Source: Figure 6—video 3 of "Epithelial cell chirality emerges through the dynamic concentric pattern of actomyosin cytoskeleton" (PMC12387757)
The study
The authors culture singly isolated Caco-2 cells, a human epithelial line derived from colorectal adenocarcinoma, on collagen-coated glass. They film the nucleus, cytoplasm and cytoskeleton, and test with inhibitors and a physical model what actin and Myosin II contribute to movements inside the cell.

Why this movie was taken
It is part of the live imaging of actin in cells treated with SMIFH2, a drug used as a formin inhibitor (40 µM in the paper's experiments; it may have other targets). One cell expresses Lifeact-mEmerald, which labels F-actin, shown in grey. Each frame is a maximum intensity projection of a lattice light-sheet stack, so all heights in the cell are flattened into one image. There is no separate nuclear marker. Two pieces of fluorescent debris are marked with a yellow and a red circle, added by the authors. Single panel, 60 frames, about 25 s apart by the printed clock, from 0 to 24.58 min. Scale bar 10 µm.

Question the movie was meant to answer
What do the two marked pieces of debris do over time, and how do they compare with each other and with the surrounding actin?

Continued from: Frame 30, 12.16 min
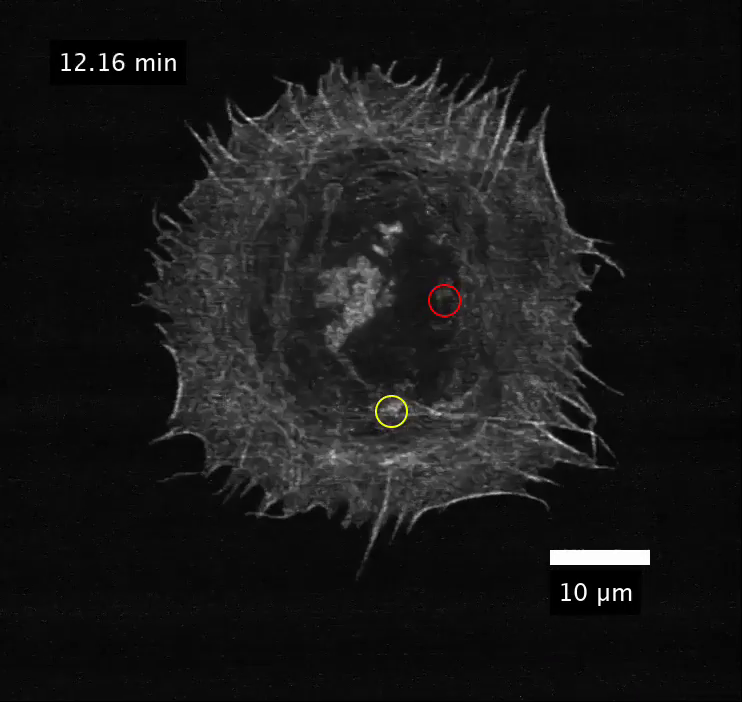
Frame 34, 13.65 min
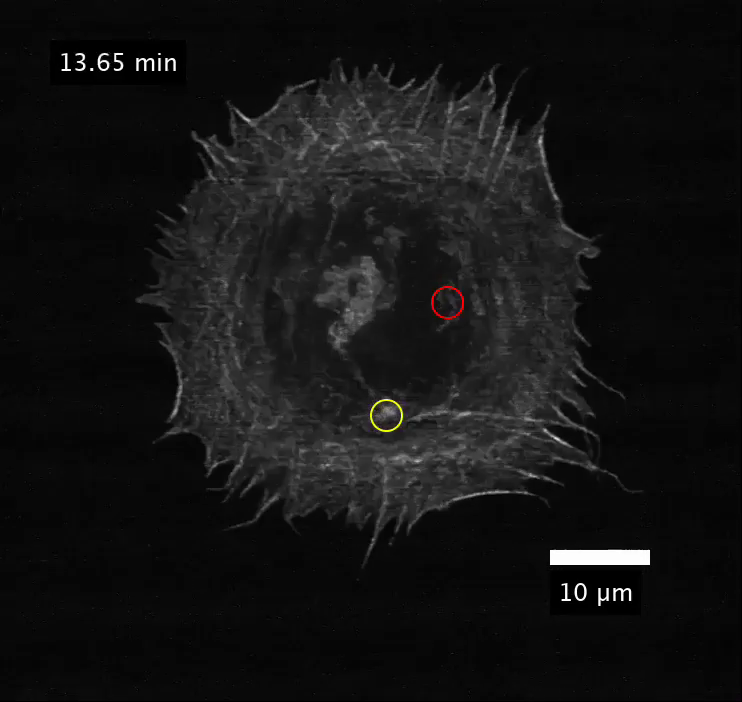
The joint clockwise step of the debris does not last, but the flow keeps going on the other side of the cell, so circulation in SMIFH2 is out of step around the ring. Over 1.5 min the yellow-circled piece moves only about 0.65 µm, partly clockwise and partly outward, mostly midway through. The faint red-circled piece first slips slightly back, then nets about 0.3 µm clockwise, close to marking error. Their spacing rises from about 12.3 to 12.9 µm, and the central clump stays put. Meanwhile ring actin opposite the debris slides about 6° clockwise, close to 1 µm. The forces are therefore probably local and intermittent, though actin at different heights may also move differently.

The bundle between the yellow piece and the edge sharpens into one gently bowed line, and the thin strand to the clump persists. Filaments may be bundling there, but the bow gives no sign of a taut cable pulling the piece. The two bright patches above the clump disperse, so any actin gathering there was brief.

At the edge, two spikes beside the red piece's side of the cell curl and pull in by about 3 µm, while one nearer the yellow piece's bundle lengthens by a similar amount.

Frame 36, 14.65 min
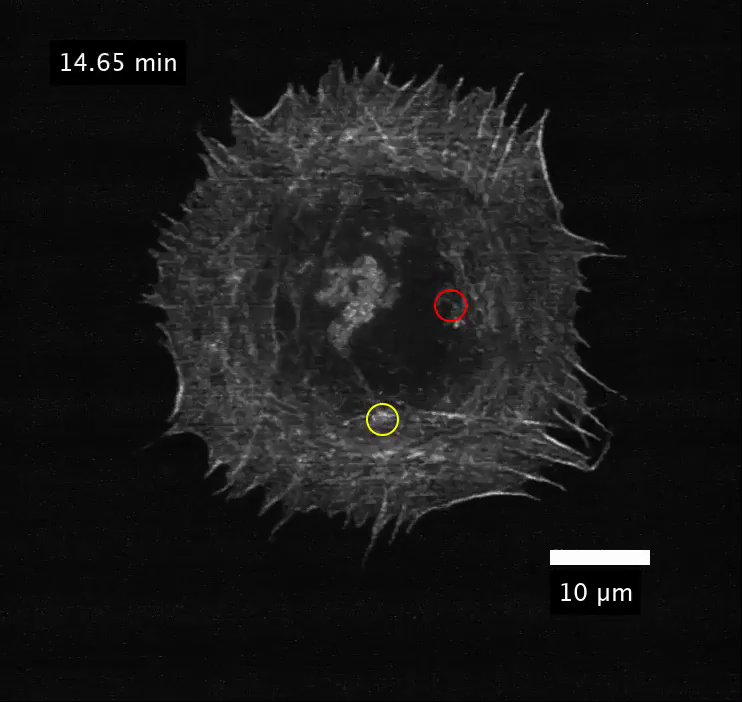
The debris pieces again move little and largely independently, while ring actin across the cell continues clockwise. The yellow-circled piece creeps about 0.3 µm clockwise, then moves about 0.5 µm outward. The faint red-circled piece first slips back about 0.5 µm, then moves about 1 µm clockwise and outward, netting about 0.5 µm. Their spacing rises from about 12.9 to 13.3 µm while the central clump stays put. Opposite them, the inner arcs slide about 5° clockwise, roughly 0.75 µm in a minute. Circulation in SMIFH2 therefore persists, but the debris is only loosely carried by it for now. Actin beside the red piece brightens and lies about 1 µm further outward, so the actin-poor border may be widening there, though a height change could mimic it.

The clump's tail compacts but keeps its thin strand to the yellow piece, whose brightest part now lies nearly in line with the bundle behind it, suggesting coupling without proving a pull.

At the edge, a folded corner opens into a spike about 3 µm longer, while a long spike swings and folds back to meet a neighbour's tip, probably a flexible protrusion with little adhesion.

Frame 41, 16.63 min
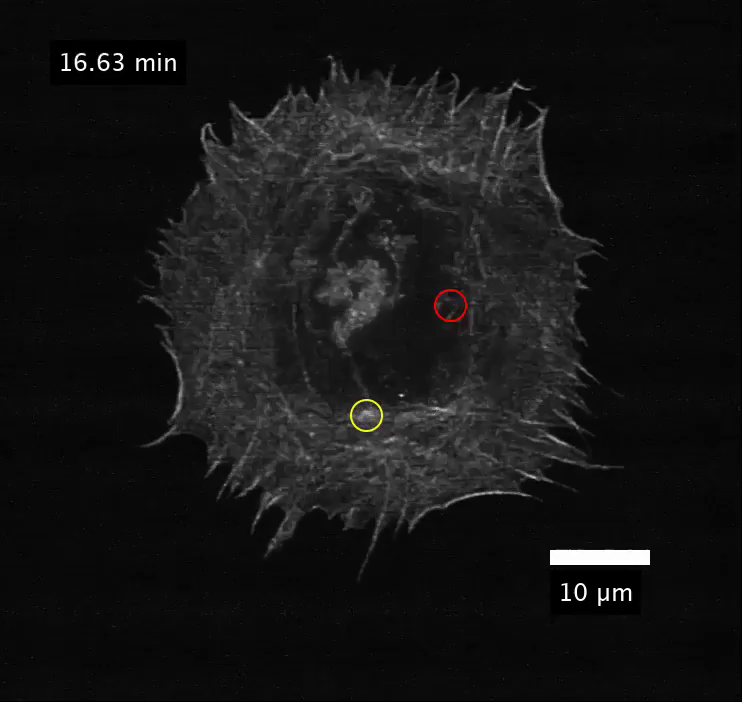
The yellow-circled piece resumes clockwise travel together with actin on the opposite side of the cell, while the red-circled piece only wavers. The yellow piece covers about 1.7 µm in 2 min, fairly steadily and slightly inward. Across the cell, ring actin slides about 8 to 9° clockwise (roughly 1.4 µm), and the stalked actin ring above the clump is carried by a similar distance. The faint red piece moves out by just under 1 µm, then slips back to where it started, and their spacing rises from about 13.3 to 13.9 µm. Circulation thus spans much of the ring but does not carry the red piece, which is probably held in another layer. Its return also weakens my idea that the actin-poor border was widening there.

The lower end of the thin strand from the nearly stationary clump swings with the yellow piece, supporting a physical link, though not a pull. The bundle behind the piece breaks into short segments, so the piece moves without a continuous cable; it may have been a tether that loosened.

Thin fibres sharpen along both sides of the dark region, and the stalked ring now reads as a knobbed strand, probably compacting or shifting in height as it travels. At the edge, paired spike tips separate and other tips hook over, so turnover continues in SMIFH2.

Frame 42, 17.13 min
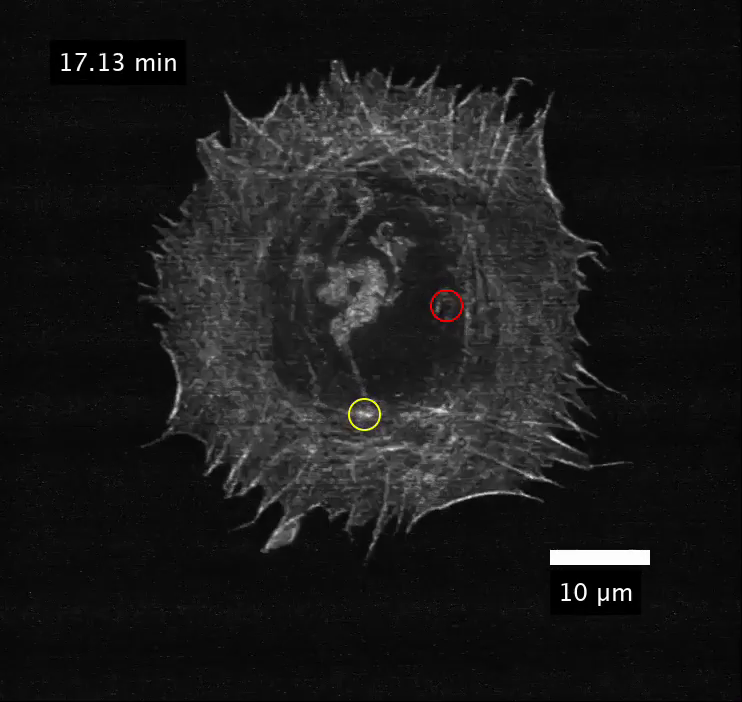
The steady clockwise travel of the yellow-circled piece almost stops, although ring actin across the cell keeps creeping clockwise by about 2° (0.3 to 0.4 µm). Over 30 s the yellow piece moves only about 0.2 µm, near marking error, while the red circle shifts about 0.4 µm inward, toward the actin-poor centre and not along its border. A faint fleck lies on the inner side of that circle, but the shift is no larger than its earlier wavering. Spacing barely changes, from about 13.9 to 13.7 µm.

The strand from the clump's tail still ends at the yellow piece and reads as more continuous, which favours a lasting link. Because this frame is sharper overall, the clearer strand and the crossing bundles along the inner border need not mean new assembly. Above the clump, actin now forms a small open hook, probably a curled filament bundle or membrane fold.

At the edge, one protrusion opens into a leaf-like flap and a longer spike nearby pulls in by 1 to 2 µm, so protrusions remodel while the debris nearly rests.

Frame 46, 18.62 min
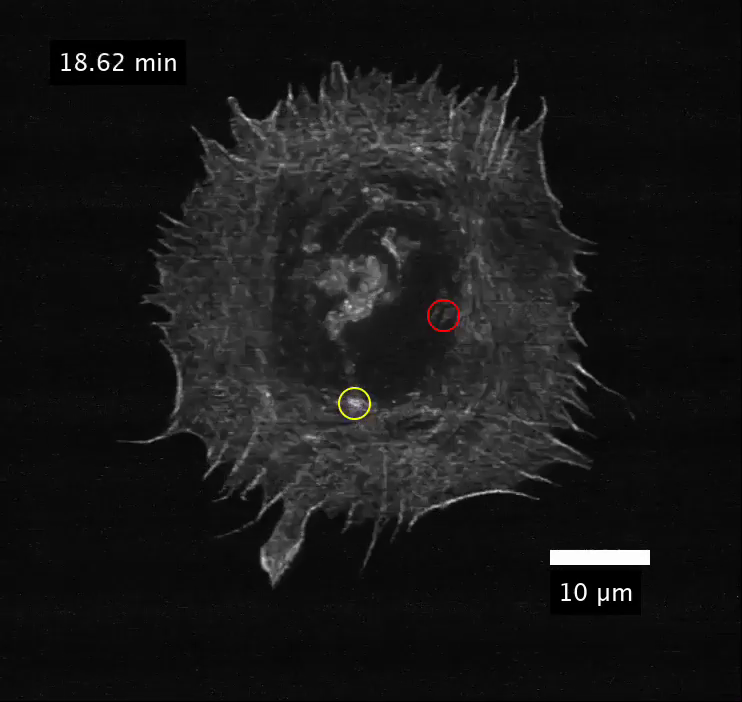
Both debris pieces move again, and the whole inner actin system turns clockwise with them. The yellow-circled piece travels about 1.5 µm, roughly as far inward as clockwise, at a fairly even pace before slowing at the end. The faint red-circled piece starts later and moves about 1 µm clockwise. Across the cell, ring actin slides about 7 to 8°, the knobbed strand moves about 1.2 µm, and the central clump turns about 6° without leaving its place, all clockwise. Debris, ring and clump therefore share one circulation in this interval, with the clump near the pivot. The debris spacing falls from about 13.6 to 12.5 µm and the border near both pieces sits slightly further inward, so residual contraction may also be drawing it in, though a height change could look similar.

The strand from the clump's tail fades into a few dots while the yellow piece keeps moving. This weakens the lasting link I favoured, although the frame is smoother and dimmer.

At the edge, the leaf-like flap grows about 3.5 µm into a necked, club-shaped protrusion, while a long spike across the cell shortens by about 4 µm. SMIFH2 therefore leaves substantial protrusive activity, perhaps through branched actin assembly, though Lifeact cannot identify the nucleator.

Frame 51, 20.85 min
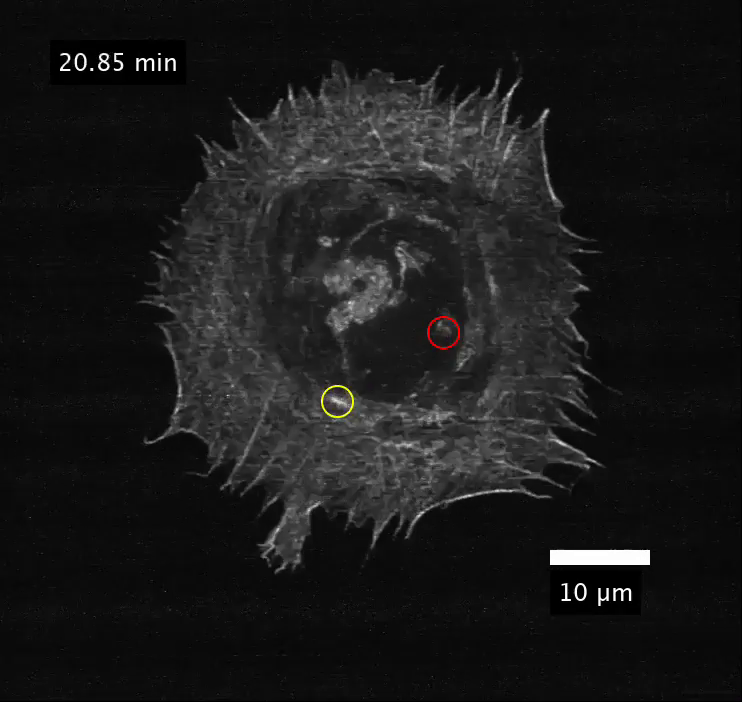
Clockwise circulation continues through the interior, and both debris pieces now travel by similar amounts: about 1.7 µm for the yellow-circled piece and 1.65 µm for the red-circled one. They are not in step at first. The red piece starts, slips outward and back, then advances faster, while the yellow piece moves early, pauses, and speeds up with it in the last 30 s. Across the cell, the knobbed strand and a bright actin spot are carried about 1.8 and 1.4 µm the same way round, ring actin slides about 9°, and the central clump turns roughly 6 to 8° in place. This is shared circulation around the clump, while the meshwork near the edge stays still.

The strand from the clump is clear again, so its earlier fading was not a lasting loss. Yet its lower end hardly moves as the yellow piece passes it by about 1 µm, which argues against the firm link I favoured. The red fleck is clearer, so its track is more trustworthy.

Bundles sharpen along the border beside the red piece, perhaps compacted by residual contraction. At the edge, the club-shaped protrusion shortens by 1 to 2 µm and its tip splits into small spikes, while a long spike nearby shortens by about 3 µm.

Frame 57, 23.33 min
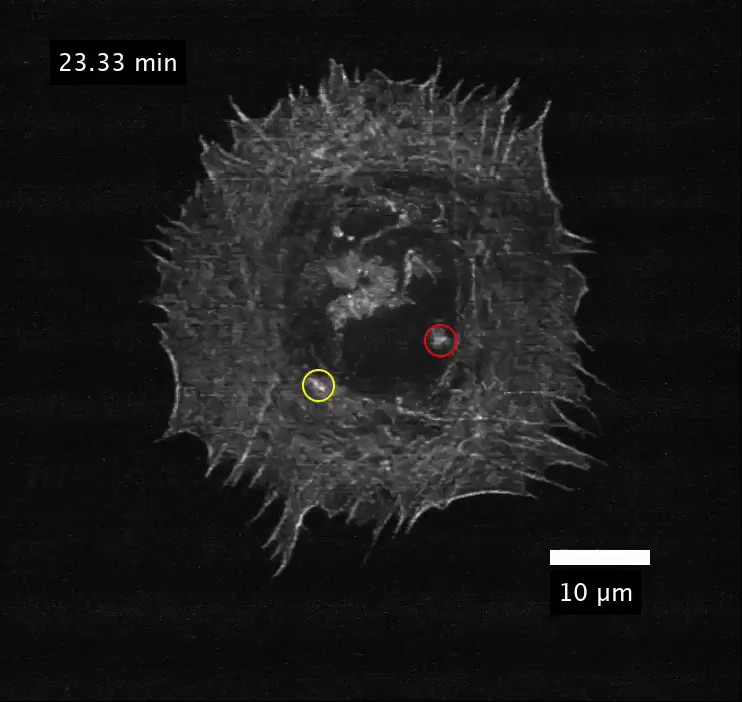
Clockwise circulation is at its broadest so far. The yellow-circled piece travels about 2.5 µm, with a small slip back midway and its fastest step last. The red-circled piece stays put for over a minute, then moves about 1 µm the same way. Their spacing rises only from about 12.7 to 13.1 µm. Across the cell, a bright actin spot above the clump and the knobbed strand each move about 1.5 µm clockwise, and ring actin slides about 11°. The central clump stays in place but turns about 10° clockwise, as a body near the centre of a rotating interior should. The red piece's long pause shows that the flow still slips between layers.

The red piece brightens sharply into a compact cluster just before it moves, well beyond the change around it. It may have gathered actin or tumbled, or been joined by nearby material.

The strand from the clump breaks into dots as the yellow piece pulls away, further weakening the tether idea. At the edge, the club-shaped protrusion loses its flap and narrows to a tapered spike, so remodelling continues in SMIFH2.

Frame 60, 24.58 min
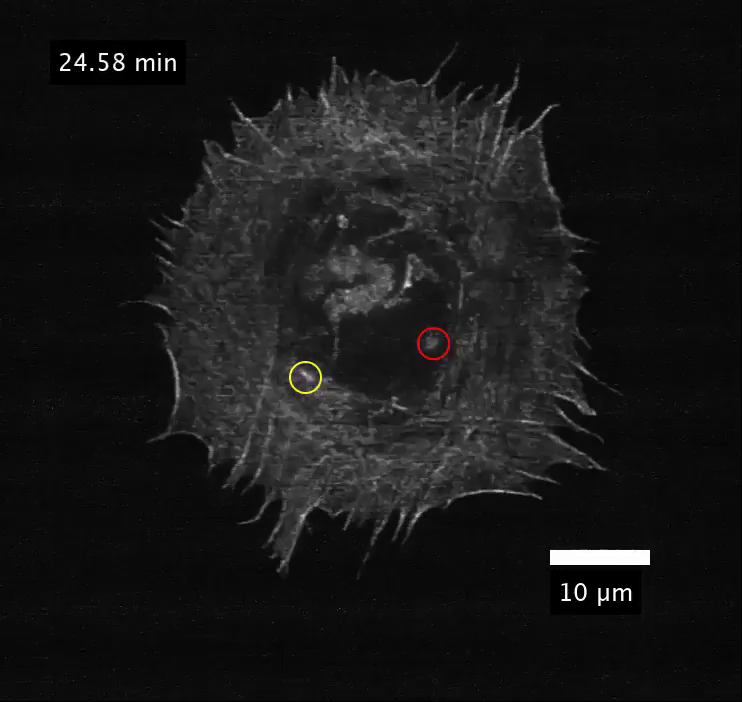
Circulation around the cell centre continues to the end of the movie, but not as rigid rotation. The yellow-circled piece moves about 1.6 µm clockwise, fastest midway and slower at the end. The red-circled piece shifts about 0.75 µm, more inward than clockwise, then stalls; their spacing is about 13.3 µm. The spot above the clump moves about 1.2 µm clockwise, ring actin there slides about 5°, and the clump turns a further 6 to 8° in place. The red piece dims, so its brightening was temporary. The clump's strand reforms, ending over 3 µm behind the yellow piece, which is strong evidence against a tether.

Across the movie, both pieces advance clockwise around the cell centre, by about 118° for the yellow and 89° for the red, with net shifts of about 16 and 11 µm. The clump turns about 55 to 60° the same way, and ring actin opposite the debris about 85°, while the edge does not rotate. SMIFH2 therefore leaves directional but intermittent flow that carries much of the inner actin. Without an untreated cell here, any slowing by the drug cannot be judged. At the edge, two spikes lengthen by 2 µm or more as others retract.

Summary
In a lone Caco-2 cell, actin and Myosin II can organise around the centre and carry cytoplasm and nucleus. Here, in SMIFH2, the interior still circulates clockwise over 24.58 min, unevenly, while the outer meshwork stays put. The debris moves clockwise at first (0–1.24 min). The red circle then steps back (1.74–2.23), which may be partly marking error because that piece is so faint. Between about 4.2 and 6.7 min the interior briefly shifts sideways without turning, and from about 8 min rotation dominates. An actin ring with a stalk, on the side opposite the debris, is carried about 70° clockwise between 6.7 and 24.58 min, close to the yellow-circled piece's 75° in the same time. The central clump keeps its place but turns about 55–60° clockwise, so it lies near the pivot. Movement is broadest in the last 8 min. Spikes extend and retract throughout at a non-rotating edge. Formin-independent assembly, residual myosin activity or incomplete inhibition could sustain the flow. SMIFH2 half-inhibits non-muscle myosin 2A at about 50 µM in vitro (PMC8121067), so at 40 µM some motor activity probably remains. Lifeact cannot separate these.

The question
The movie answers this largely. Both pieces travel clockwise around the cell centre. Between 0 and 24.58 min the yellow-circled piece sweeps about 118° (net about 16 µm) and the red-circled piece about 89° (net about 11 µm) around the cell's centroid; a centre nearer the dark region makes the gap wider. The frames at 0, 4.22, 8.69, 16.63 and 24.58 min show this. Spacing rises from about 9 to 13–14 µm, so they do not rotate rigidly. The surrounding actin is not a still background: ring actin 7–11 µm from the centre, opposite the debris, slides about 85° clockwise, in step with the debris overall but not burst by burst, and the clump turns with it more slowly. Actin beyond about 15 µm from the centre shows almost no rotation. Red's faintness, flattened heights and 25 s sampling leave the coupling unclear. Without an untreated cell, this movie cannot show the drug's effect.

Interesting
1. The red-circled piece lags, mostly between 8.69 and 16.63 min, when it gains about 2.5 µm against 6.6 µm for yellow. Flow may differ between layers, with yellow on fast cortical actin and red nearer the nucleus. In another SMIFH2-treated cell filmed in this study, debris makes a full turn in 56 min while the outlined nucleus turns only about 125°. I am confident of the lag, not its cause. Unprojected 3D tracking with a nuclear marker would test this.

2. Two concave edge arcs, flanking the stretch of edge that grows the club-shaped protrusion, persist in all five frames while nearby spikes turn over. They may be contractile arcs spanning stable adhesions, meaning tension survives SMIFH2. I am confident they persist and moderately confident of the cause. Paxillin and Myosin II labels plus laser cutting, with recoil as the readout, would test this.

3. The clump turns almost in place, and its thin strand repeatedly fades and reforms, ending over 3 µm behind the yellow piece at 24.58 min. The strand may be a membrane fold or a filament bundle turning with the clump; a tether to the debris is unlikely. I am confident of the turn, and my confidence in the strand's identity is low. A membrane dye and nuclear marker, viewed in side sections, could distinguish these.

